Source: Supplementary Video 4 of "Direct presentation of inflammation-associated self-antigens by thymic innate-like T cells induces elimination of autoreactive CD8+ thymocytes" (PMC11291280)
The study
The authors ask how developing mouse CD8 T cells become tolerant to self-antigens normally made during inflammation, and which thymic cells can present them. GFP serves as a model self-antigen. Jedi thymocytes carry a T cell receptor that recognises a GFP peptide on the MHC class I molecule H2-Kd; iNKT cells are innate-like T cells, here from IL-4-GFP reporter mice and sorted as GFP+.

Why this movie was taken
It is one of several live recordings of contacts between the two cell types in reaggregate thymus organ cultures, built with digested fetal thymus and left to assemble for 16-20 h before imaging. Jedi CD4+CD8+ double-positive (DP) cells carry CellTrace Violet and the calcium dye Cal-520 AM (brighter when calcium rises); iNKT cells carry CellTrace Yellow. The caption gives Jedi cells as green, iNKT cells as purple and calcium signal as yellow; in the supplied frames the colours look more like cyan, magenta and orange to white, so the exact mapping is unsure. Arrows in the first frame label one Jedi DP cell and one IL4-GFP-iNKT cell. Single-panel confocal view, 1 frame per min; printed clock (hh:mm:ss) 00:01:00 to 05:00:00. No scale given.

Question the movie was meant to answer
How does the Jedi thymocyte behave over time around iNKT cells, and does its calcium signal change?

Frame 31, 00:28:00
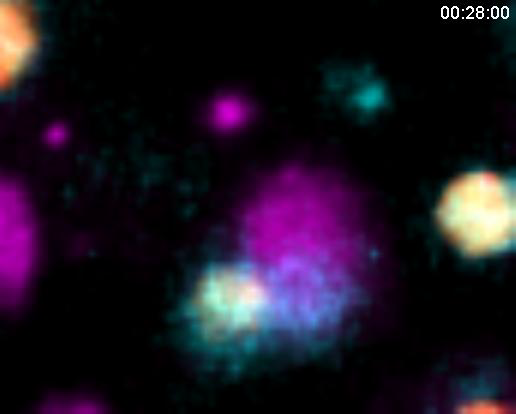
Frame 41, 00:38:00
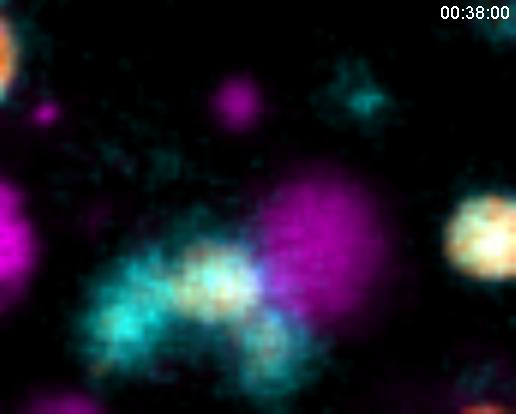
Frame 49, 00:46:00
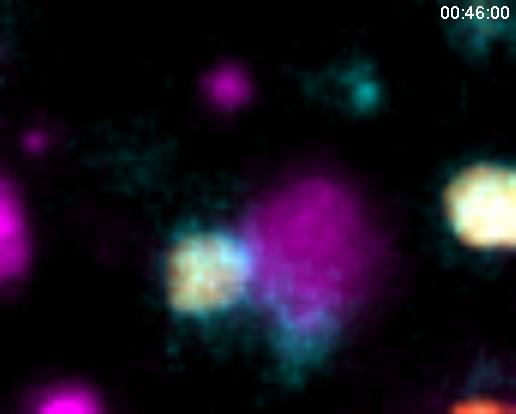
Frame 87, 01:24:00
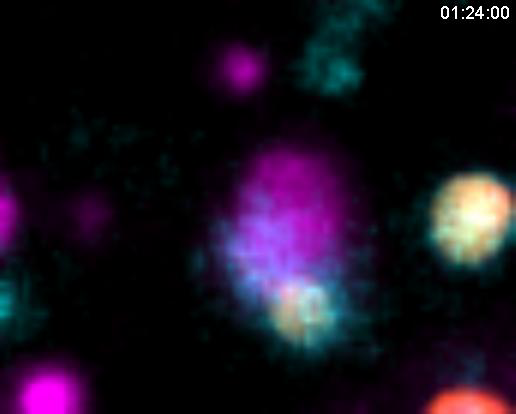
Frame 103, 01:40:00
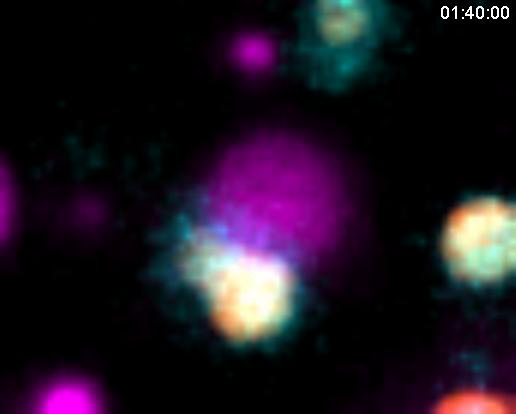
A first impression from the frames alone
Calcium bursts are often followed within minutes by repositioning of the thymocytes. Seen: the burst at 26-27 min is followed by a slide to the iNKT cell's lower end by 28 min. The burst at 67-70 min is followed by the cluster rearrangement at 71-72 min, and the burst at 110-111 min by the pair swinging under the iNKT cell at 112-114 min. The 51-54 min burst has no obvious matching movement, and cell identity after 72 min is uncertain. Established: calcium usually halts thymocytes, but it can also drive myosin contraction and calpain-dependent adhesion turnover. Inference: a burst may end by loosening or re-seating the contact, so that bursts pace scanning of the iNKT surface. The converse is also possible: mechanical shifts could carry cells through focus.

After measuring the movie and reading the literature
Two calcium flashes preceded big cell shifts
In one cluster of cells, two of seven calcium flashes in a developing T cell were followed within about two minutes by its largest moves around its partner cell, but four flashes were not, so a link between flashes and moves is possible but unproven.

The first reader proposed that calcium bursts in Jedi thymocytes are often followed by a shift of position on the iNKT cell, pacing the scanning of its surface. The deciding test, 3D ratiometric calcium over many contacts with inhibitors, cannot be run here.

Seen: after the 26 min peak the thymocyte slides 48 deg round the iNKT cell; after the 67-70 min burst the attached group swings 56 deg to its lower end. These contain the two largest relative steps from 12 min on, and the signal falls as they happen. A neighbouring cell does not dim then. The cited third case is weak: 22 deg, just after an equal opposite shift that was mostly iNKT movement.

The count is 2 of 7 bursts, or 3 of 7 with a looser cut; 0.15 and 0.087 by chance. Four bursts, ending at 11, 21, 53 and 101 min, have no sequel. Shifts at 16, 95-98 and 107-108 min have no burst just before. "Often" is not shown.

Tests for a link disagree. Mean angle change gives p=0.039, lab-frame displacement 0.010, but medians give 0.24 and 0.40. A 2-min lag between signal and relative step reaches 0.012-0.017 in two windows and 0.059 over the full one; removing the two big moves gives 0.31. Dye-based motion, which pools two thymocytes, gives 0.107 and 0.60. The test would catch an effect confined to 2 of 7 bursts only a third of the time. So neither a rule nor independence is shown.

Video 3, the one other testable movie, shows no lag, though by a weaker measure. In video 2 a thymocyte slides along a WT iNKT cell without calcium, so a burst is not required.

Saturation and overlap matter, mainly for the second case: a third labelled cell arrives at 66-67 min and dye area halves at 72 min. The first case is safer, as the two-cell dye pattern rotates as a unit.

Inference: coincidence within a motile cluster is most likely (about 55%); release from a calcium stop signal is a real alternative (about 25%). That alternative would be a new setting for known relations: calcium with arrest in thymocytes (PMC3660248), with pauses in T cells (PMC5747518), and in synapse breaking (PMC7049817). Myosin and calpain are untested. The source paper reports calcium, longer contacts and possible death, and plots repeated peaks, but does not relate bursts to repositioning.

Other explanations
1. Fall of a calcium stop signal lets the cell move (about 25%). For: both large moves occur as the signal falls; lag peaks at 2 min after, not before; known inverse calcium-motility relation. Against: four bursts end without a move; long static periods at low signal (about 30-50 and 55-65 min); no repeat in video 3.

2. Overlap, identity switch or depth change makes part of the burst and the move (about 15%). For: saturation, area surges, third cell at 66-67 min, CTV area halving at 72 min. Against: at 26-28 min the two-cell dye pattern rotates as a unit, and the neighbour cell does not dim. The 26 min case is safer than the 70 min case.

3. The burst drives re-seating through myosin or calpain (about 3%). For: order of events in two cases; calcium chelation retains synapse symmetry in mature T cells. Against: nothing here tests it.

4. Movement triggers calcium (about 2%). For: shifts precede the 100 and 110 min bursts, and the 20 min one (17.7 deg). Against: 2-6 deg before the 26, 51 and 67 min bursts; steps before burst start not above null (p 0.57-0.93 for 145/150 thresholds by mean or median in most runs; lowest 0.37).

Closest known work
Nearest opened: PMC5747518 (passages): intermittent calcium signals coincide with pauses in mature T cells; turning with calcium events is called likely but not established. Same idea; differs in cell stage and in lacking a prolonged cognate contact.
PMC3660248 (passages): DP thymocytes meeting negative-selecting peptide show calcium rise with arrest. Same stage and inverse relation; no per-burst repositioning in the passages read. It cites Bhakta et al. 2005 (calcium oscillations and thymocyte motility), not opened.
PMC7049817 (passages): blocking calcium retains synapse symmetry at 20 min, so calcium may help break synapses; mature CD4 T cells on a surface.
PMC7084896 (passages): calcium oscillations more frequent in conjugated T cells; no movement analysis in the passages read.
PMC6525199: abstract only.
Left as new: at most, two moves within a lasting contact on an iNKT cell after bursts.

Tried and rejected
Neighbour-brightness control first returned NaN, repeated correctly in a check. Windows past 150 min in a check contain NaN; their p=0.0 values are ignored. First video 3 track locked onto the caption text, redone with text masked. Earlier positive control (seven events planted on the seven largest windows, p=0.0097) was too easy; replaced by the power test. My first reading, that calcium and movement are largely independent and the finding not real, is withdrawn: checks give some support for a lag and show low power.

